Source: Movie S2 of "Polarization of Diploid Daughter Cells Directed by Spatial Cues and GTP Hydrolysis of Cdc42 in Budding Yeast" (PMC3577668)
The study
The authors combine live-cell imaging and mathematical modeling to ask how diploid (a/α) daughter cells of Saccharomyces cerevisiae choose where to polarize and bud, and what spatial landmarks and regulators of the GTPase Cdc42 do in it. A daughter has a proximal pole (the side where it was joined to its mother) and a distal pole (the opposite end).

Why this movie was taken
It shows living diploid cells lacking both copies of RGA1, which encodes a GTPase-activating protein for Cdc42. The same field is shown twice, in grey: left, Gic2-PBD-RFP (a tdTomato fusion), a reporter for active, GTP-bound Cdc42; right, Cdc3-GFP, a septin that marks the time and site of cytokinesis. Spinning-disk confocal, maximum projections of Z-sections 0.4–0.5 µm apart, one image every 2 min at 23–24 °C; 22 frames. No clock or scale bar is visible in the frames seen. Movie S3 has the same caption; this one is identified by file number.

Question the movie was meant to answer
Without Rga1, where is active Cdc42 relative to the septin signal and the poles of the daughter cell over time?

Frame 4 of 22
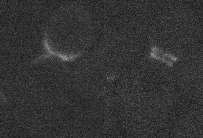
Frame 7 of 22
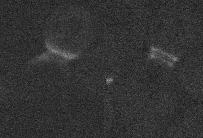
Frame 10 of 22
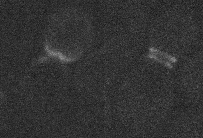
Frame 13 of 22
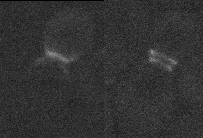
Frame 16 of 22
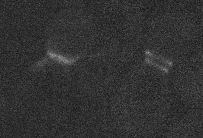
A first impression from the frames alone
Active Cdc42 occupies the daughter's old division site and stays about 38 minutes, through cell separation. Seen: Gic2-PBD becomes clear at the proximal pole in frame 3, narrows to a continuous bar about as wide as the Cdc3 rings, turns with the daughter's ring at separation (17), jumps with it (20) and ends as a cup spanning it (22). Established: Rga1 normally keeps Cdc42 off at this site. Inference: without Rga1 the zone belongs to the daughter's own cortex and sustains itself without contact with the mother. A normal brief redirection at cytokinesis does not explain this duration. It is one cell, and the companion Movie S3 cell keeps a distal cap, so the outcome is variable.

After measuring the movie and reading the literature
Active Cdc42 lingers at daughter's old division site
In one yeast daughter cell lacking Rga1, the growth-directing protein Cdc42 stays active for about 40 minutes at the place where the cell was cut from its mother; the source paper shows this same cell and counts such cells as about a quarter of those filmed.

A yeast daughter normally directs its Cdc42 machinery at the cut surface only briefly during cytokinesis, then at the far pole where a diploid daughter buds. In this one daughter without Rga1 the first step happens and the second is not seen.

No rescue, GAP-dead allele, face-on view or follow-up to budding exists in these movies, so cause is inferred. The observation itself is real. The distal cap gives way to a proximal one between frames 2 and 4: proximal signal rises from 10 to 59, distal falls from 45 to 7. The proximal zone holds 54-62 through frame 16, is about as long as the septin rings, and turns with the daughter's ring when the two part. Frames are not repeated or saturated. Figure labels suggest one missing image, giving about 40 rather than 38 min (inference).

Some measurements go against a simple 'stays'. The zone drops to under half at frames 20-21 and recovers only partly, also when measured without a fitted circle. Interior red signal falls as well, so bleaching, focus or rotation may contribute.

The other movies, one cell each, fit a GAP-loss explanation only in part. The wild-type cell shows a two- to three-frame proximal signal before its cap returns. The rga1 bud8 cell keeps the zone for frames 10-28. But the second rga1 cell stays distal, and a bud8 cell with Rga1 keeps a fainter proximal zone for about 34 min. Duration is therefore no proof of lost Rga1. The paper separates the genotypes by position: within the ring in 8 of 8 rga1 bud8 cells, adjacent in 7 of 7 bud8 cells. Persistence without contact with the mother is not shown, because the cells are still adjacent and the rings touch at frame 22.

All of the main claim is in the source paper. Fig. 4A,a is this cell, and its legend states continuous proximal localization from cytokinesis to the next G1. The text places Movie S2 in a class of 26.3% of 19 rga1 daughters, against 57.9% distal, and Fig. 7Ab models it. PMC3582507 also reports active Cdc42 at the old neck in rga1 cells, and PMC7328677 summarises Rga1's role.

What is left, the dip at separation and a mother-side crescent, is one cell with ordinary causes open. The finding is sound but already reported, so interest is low.

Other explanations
1. Long duration alone is a sign of lost Rga1. ~0.05: 1 of 1 bud8 cell with RGA1 holds a proximal zone for ~34 min (mostly 13-25 against 4-9 at the sides; single frames at 8-9). The distinguishing feature is position: the paper reports within the ring in 8 of 8 rga1 bud8 and adjacent in 7 of 7 bud8. In my check the PBD maximum within 14 px of the main septin blob stays at 82-130 in S4 (frames 10-28) but drops to 10-15 late in S5, as if the zone lies off that ring; the blob there is mostly the mother ring, so this is weak.
2. Normal but slow redirection, distal cap yet to return. ~0.1: 15.8% of rga1 daughters go proximal then distal and the movie ends before budding. Against: distal 4-10 in frames 4-22.
3. Mother signal or neck blur in a maximum projection. ~0.03: crescent follows the daughter outline after the rings part.
4. Artefact creates the zone. ~0.02; the dip alone may be bleaching, focus or rotation.

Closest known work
PMC3577668 (source; opened): same cell, same conclusion, with counts and model. Nothing of the main claim is left as new.
PMC3582507 (opened in part): bud-neck accumulation of Gic2-PBD-RFP after ring contraction in rga1 cells (n > 100 per strain), citing earlier work for Cdc42 activation at, and budding inside, the old neck without Rga1. Same marker, site and mutant; differs in its focus on gps1, and the passages read do not follow diploid rga1 daughters through separation.
PMC7328677 (review; opened in part): Rga1 'essential for preventing polarization within old cell division sites'.
The original haploid Rga1 report is the source's ref. 34, known here only through citations; not found in the search. PMC3730058 and PMC10617600 seen in search, not opened.

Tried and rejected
Lifetime as the mark of lost Rga1: rejected, because bud8 holds a proximal zone too. In-ring versus beside-ring from the movies alone: not decidable, with unequal panel widths and a septin-blob test that mixes mother and daughter rings; the paper's merge and scoring are used instead. Cdc3 moment fits after frame 16 pool two rings; discarded. The wild-type circle drifts as that cell elongates and its fixed sectors miss the turning cap after about frame 8; frames 3-6 and the images are used. The dip was rechecked without a circle and is real in the pixels, cause open. Splicing, saturation and repeats excluded.

